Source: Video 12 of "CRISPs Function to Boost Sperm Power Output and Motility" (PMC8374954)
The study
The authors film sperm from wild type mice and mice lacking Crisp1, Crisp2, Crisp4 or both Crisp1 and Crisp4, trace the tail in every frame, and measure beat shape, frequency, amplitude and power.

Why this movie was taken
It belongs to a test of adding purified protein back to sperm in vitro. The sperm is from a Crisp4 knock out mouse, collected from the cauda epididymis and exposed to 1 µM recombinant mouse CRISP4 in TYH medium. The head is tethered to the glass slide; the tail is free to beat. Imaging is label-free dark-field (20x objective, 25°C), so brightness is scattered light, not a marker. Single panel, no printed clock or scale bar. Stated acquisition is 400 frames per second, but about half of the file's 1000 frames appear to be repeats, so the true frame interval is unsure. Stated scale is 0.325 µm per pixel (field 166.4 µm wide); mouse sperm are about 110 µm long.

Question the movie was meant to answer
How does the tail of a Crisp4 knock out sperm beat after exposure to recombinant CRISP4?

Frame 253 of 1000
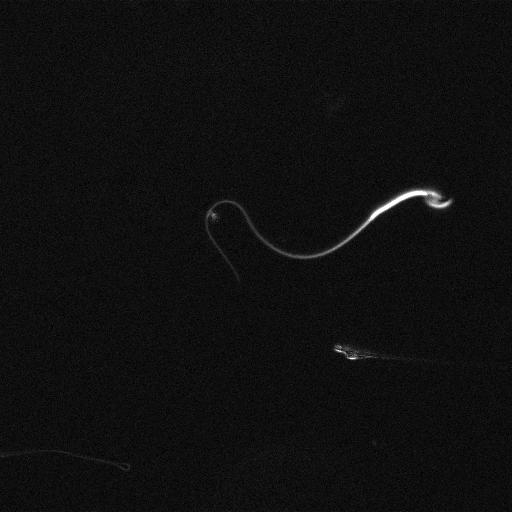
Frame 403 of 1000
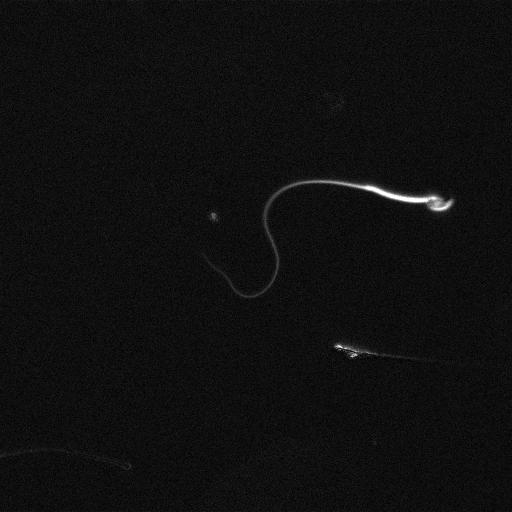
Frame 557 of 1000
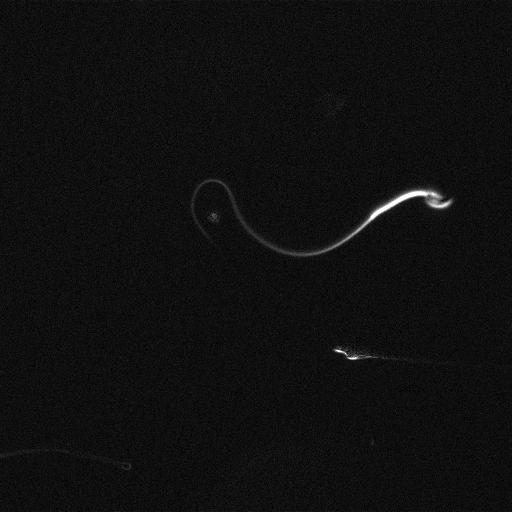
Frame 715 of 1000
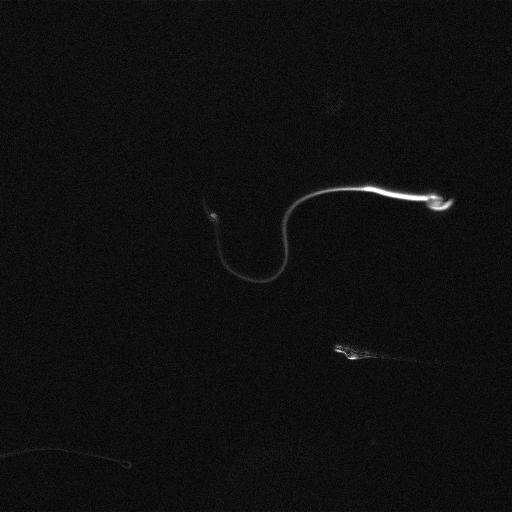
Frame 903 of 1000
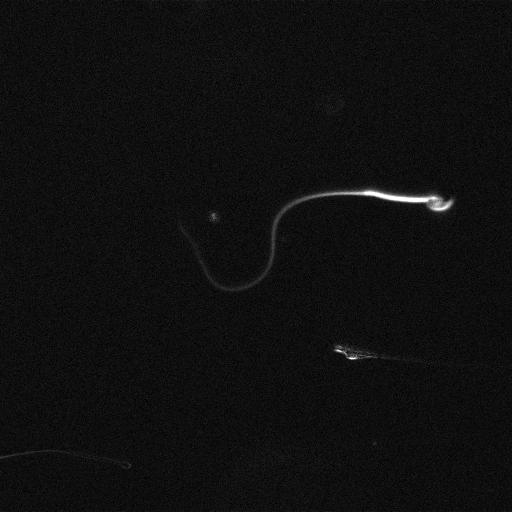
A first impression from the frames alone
The distal waveform drifts while the midpiece returns to the same posture. The notes treat the waveform as essentially unchanged. Frames paired by midpiece shape and annulus position disagree. Frames 172 and 713 have almost the same midpiece and annulus, yet in 713 the distal reverse bend lies roughly 8 µm nearer the head axis and the tip is displaced by roughly 20 µm. In 685 the distal hook crest is roughly 11 µm farther to the anti-hook side than in 143, and 229/715 and 253/557 shift the same way. Frames 45 and 827, both near peak arch, also differ: the tail end reaches much farther to the anti-hook side in 827 and ends in a different curl. Frame 903 looks partly reverted, so the drift may not be monotonic. The basal oscillator can therefore repeat while the base-to-tip phase lag, distal bend size or mean distal curvature changes over several beats. Inferred causes are a slow Ca2+, cAMP or pH change acting on the principal piece, where CatSper is located, a delayed effect of added CRISP4, a rotating beat plane, or a simple consequence of the longer beats in mid-film. My distances are estimates from the contact sheets.

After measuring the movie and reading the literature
Tail-tip drift is mostly a whole-tail tilt
In this head-tethered mouse sperm the tail tip sits steadily further to one side for the same midpiece posture, but tracing shows that a slow tilt of about 8-11 degrees of nearly the whole tail, set up in the part nearest the head, accounts for most of it, with no clear separate change in the far end of the tail.

A sperm tail passes bends from neck to tip, so a small change of angle near the head moves the tip a long way. The first reader matched frames by midpiece posture and saw that the far tail did not match.

That is seen. The reader's five pairs differ by 13-17 µm at 100 µm along the tail, to the anti-hook side. Over 104 pairs of beats, the shift at 95 µm grows by 0.96 µm per beat (p < 0.001). Repeated frames are confined to 291-301 and do not explain it.

The reading as a distal change is not supported. The average midpiece angle drifts too. At matched whole-tail phase, the tail beyond 12 µm turns almost uniformly, by 0.12-0.19 rad. Subtracting a uniform tilt of 0.16 rad leaves a slope of 0.02 µm per beat; subtracting the beat-by-beat tilt measured only at 22-40 µm leaves -0.02. Among the four other measurable films, three show a similar trend, including untreated Crisp4 knockout Video 7, and tilt removal abolishes it in all three; untreated wild type Video 3 shows none. So added CRISP4 is not needed. These are one cell per condition and say nothing about rates by genotype.

Measurements against me: a tilt taken from the midpiece alone removes only two thirds of the drift (p = 0.029 for the rest). With phase taken from the proximal half, a distal excess of 0.19 rad remains (p = 0.085), and the whole-tail phase test found injected distal ramps of one sign only. Two small residual trends remain in Videos 7 and 3 in one version of the correction. A minor principal-piece contribution is therefore not excluded.

Untested: the cause of the tilt. Slip of the tethered head, slow neck bending and roll were not separated; my head-rotation measure was too coarse. Nothing in the film reports Ca2+, cAMP or pH.

The paper does not discuss a trend in the passages read. Its Figure 6D shape cycle, coloured by frame, shows early and late loops offset; Supplementary Figures 6 and 7 do not address it. The nearest work I opened describes slowly varying rotation of tethered human sperm, and tethered mouse sperm can spin. What is left is a small case of known behaviour and a caution: matching by posture turns a slight tilt into a large apparent change at the tip.

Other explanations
1. Distal principal-piece change of its own (Ca2+, cAMP, pH): 8%. For: 0.19 rad distal excess with proximal-only phase, p = 0.085; residual 0.31 µm per beat after midpiece-only tilt removal, p = 0.029. Against: gone when the tilt at 22-40 µm is removed; no distal trend at matched whole-tail phase. Needs ion or second-messenger imaging, which cannot be done on this film.
2. Delayed effect of added CRISP4: 2%. Against: the same kind of trend is in untreated Crisp4 KO Video 7. Not formally testable: no film before and after addition.
3. Longer beats alone: 3% as sole cause, but a contributor. For: midpiece mean follows period (rho 0.91), lag to 60 and 80 µm follows period (0.75, 0.73). Against: mean principal-piece angle follows beat number (t 5.4), not period (t -0.6).
4. Rotating beat plane or roll: it could itself produce part of the tilt; 2% as an alternative. Traced length stays 334-354 px in the middle 90% of frames, a weak test without z data.
5. Repeated frames, focus or tracing: under 1%. Repeats are confined to 291-301 and masked; traces lie on the tail by eye.

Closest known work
Nearest: PMC5680276 (opened by keyword): tethered human sperm revolve about the tether at a rate that varies slowly with time, tied to second-harmonic intensity, with average curvature sometimes following the same course. Same: slow rotation of a tethered sperm. Differs: human, continuous rotation; here mouse, 8-11 degrees over about 14 beats.

PMC8159377 (opened by keyword): same lab and assay; non-zero mean shape, noisy cycles, natural fluctuations within a sample. Differs: no slow within-film trend in the passages read.

PMC4354980 (opened by keyword): tethered mouse sperm can spin, direction set by head orientation. Differs: much larger rotation.

PMC7616081 (opened by keyword): Chlamydomonas beats have noisy waveforms and intervals correlated over many beats. Differs: organism, no tether.

PMC10063217: abstract only.

Left as new: only the size of this small tilt, and that it mimics a distal waveform change.

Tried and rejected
Repeated frames: only 291-301. Lag drifting with time: follows period, not beat number. Midpiece-history model as a decisive test: absorbs injected drift, and with the midpiece input detrended leaves a near-uniform 0.24-0.31 rad trend. Head-patch rotation: too noisy. A check gave no output; replaced by checks. The beat at frames 55-97 carries a weak extra bend and was left out of the trend tests in checks (main) and most of it in 19 and 40. Video 4: tracing fails in blur. Video 10: irregular beat, midpiece state predicts the tail poorly (R2 about 0.2), so its result is less secure.

